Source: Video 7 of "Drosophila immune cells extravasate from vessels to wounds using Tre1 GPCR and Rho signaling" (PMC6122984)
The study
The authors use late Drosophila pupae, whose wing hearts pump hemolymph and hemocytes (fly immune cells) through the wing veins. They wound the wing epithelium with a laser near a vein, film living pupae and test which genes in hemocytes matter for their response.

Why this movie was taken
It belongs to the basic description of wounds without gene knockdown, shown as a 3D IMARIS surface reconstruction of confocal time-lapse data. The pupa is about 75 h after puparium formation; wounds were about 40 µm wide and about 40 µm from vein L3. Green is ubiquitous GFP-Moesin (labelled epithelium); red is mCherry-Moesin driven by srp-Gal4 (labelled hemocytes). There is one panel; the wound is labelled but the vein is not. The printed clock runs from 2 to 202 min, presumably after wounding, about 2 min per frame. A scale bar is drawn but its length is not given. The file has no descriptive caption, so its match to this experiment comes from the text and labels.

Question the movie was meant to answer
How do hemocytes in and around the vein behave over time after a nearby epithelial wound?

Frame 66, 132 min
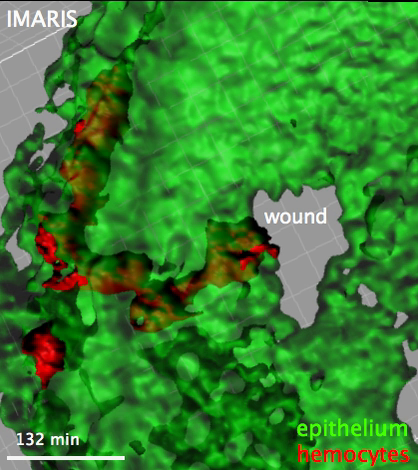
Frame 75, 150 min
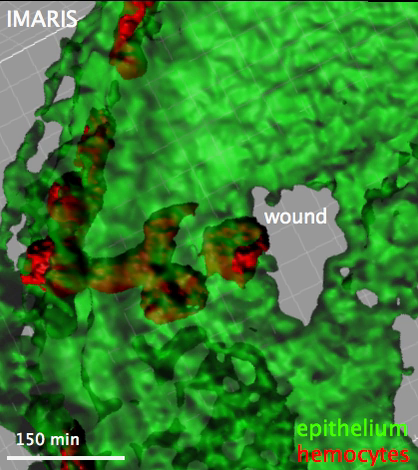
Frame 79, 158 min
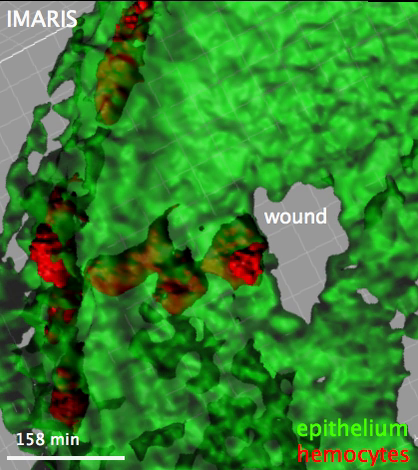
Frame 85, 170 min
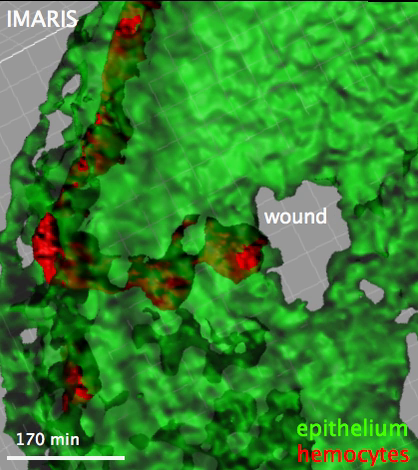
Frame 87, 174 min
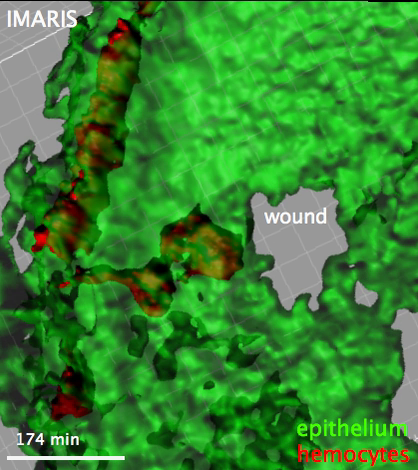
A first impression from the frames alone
Escaped hemocytes appear to go back into the vein: reversible crossing. Seen: the middle body thins to a strand as the file fills at the exit (130-138 min), and a thick body outside returns by 146-150 min. A rounded body beside the vein rejoins the file and withdraws (160-164 min). A third body stretched to the exit disappears vein-ward (178-184 min) while the front mass gains little. Established: reverse transendothelial migration of neutrophils is known in vertebrates. Inference: insect hemocytes may do the same, so wound residence could end by return to circulation. Overlap in depth or fusion of rendered surfaces could mimic some of this.

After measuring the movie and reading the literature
Fly blood cells go back into vein
In one movie, two blood cells that had squeezed out of a fly wing vein towards a wound appear to pull back into it, as the authors themselves show and count across many movies.

Two of the three events look like hemocytes pulling back into the vein, in one movie, and the authors report exactly this. The tests that would prove it from pixels, tracked nuclei or photoconverted cells and raw stacks showing cells in the lumen, cannot be run on a rendered surface movie. The one proxy I could run, projected-area conservation, came out against: area lost outside is not matched by a gain in the vein (correlations near zero over 3-4 frames), the vein gain in the second event lasts one frame, and neither loss is an outlier among the movie's own windows.

What is seen. At 176-184 min a body stretched between the exit and the front hemocyte mass lets go of the front, keeps contact with the vein, and shortens to a nub at the wall within about three frames. Its area goes 1381, 870, 526 px, then it is no longer a separate body; the front mass has no lasting gain (2851 to 2584 px, with one frame at 3207). At 158-164 min another body becomes continuous with the file and the exit empties from 1686 to 312 px, though some area returns over the next two frames. At 130-150 min the exit thins and refills (about 1990, 780, 1950 px), which shows only back-and-forth or replacement. The mask finds almost nothing outside before emigration and the steps survive changes of threshold; jitter is small.

Other movies do not repeat it. Video 6 has one emigrant, which pulls its tail to the wound and stays to 136 min; its area also declines late, so area loss alone does not mean return. Video 5 is unwounded, Video 8's control panel is frozen, and Video 9 is a knockdown.

The source paper decides the reading. Fig. 2 Civ-Cvii is this movie, headed 'Reverse transmigration', with two cells marked from outside to inside the file. The Video 7 legend says hemocytes often return, and the text gives 34.2% on average, n > 25, often through the original site. Figs 3, 4, S2 and S3 show no return. In vertebrates, mouse neutrophils re-enter venules, whereas one zebrafish study saw none enter the circulation.

Untested: the cause, and whether returned cells recirculate. Left over are two single observations, the back-and-forth at the exit and the front mass backing off the wound edge from under about 4 µm to about 10-18 µm by 176 min. The main finding is correct but already the authors' own.

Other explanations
(a) Depth overlap or surface-threshold artefact: supported by failed area conservation and by the outside signal shrinking overall; against it for event 3, ordered shortening over consecutive frames, threshold robustness and the authors' hemocyte-only rendering, which shares the same surfaces. About 0.05 for event 3, 0.12 for event 2.
(b) Rear body fuses with the front mass: against it for event 3, separation at frame 90 and no lasting gain (2851 -> 2584 px), despite 3207 px at frame 91. About 0.03 for event 3; about 0.1 for event 2, where other bodies touch the front mass at frame 81.
(c) Incomplete exit: the body never fully freed its tail and so withdraws rather than re-enters. A strand links event 3's body to the vein at frames 87-89, though the authors' inset reads it as a protrusion pointing back to the vein. About 0.15 as a relabelling of event 3 and overlapping with the favoured reading, because the direction is the same; best single alternative for event 1.
(d) Drift or splicing: jitter at most about 4 px per axis, netting out. Below 0.01.

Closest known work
PMC6122984 (the source; opened by passages and figures): same cells, same movie, same claim with a frequency. It leaves nothing new in the main finding.
PMC4504024 (opened by passages): mouse neutrophils re-enter the venular lumen through endothelial junctions and crawl back into circulation; same behaviour, different animal, cell and wall.
PMC3413999 (opened by passages): zebrafish neutrophils migrate away from tail wounds, but in over 500 h of observation no photoconverted cell was seen entering the circulation; same departure from the wound, no vessel re-entry.
PMC4661044 (not opened, search abstract only): photoconverted reverse-migrated zebrafish neutrophils.
PMC11856899 (opened by passages): butterfly wing hemocytes travel along lacunae to wounds; no return in the passages read.

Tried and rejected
Area conservation as proof of entry: failed, because the vein file changes by itself and one projection hides depth. Event 2's +1160 px vein gain, used in my first draft, is dropped as support: it lasts one frame and the whole file does not rise. Ranking event losses against all windows: not outliers. Drift: rejected. V6 comparison: its exit strip falls 679 px at 78 min, 84 at 84 min, 0 by 90 min, while area outside stays about 3800-4200 px to 120 min and then declines to 3349 by 132 min, so some outside area loss occurs without return, from a fixed emigrant. V5, V8 and V9 cannot serve as return controls.

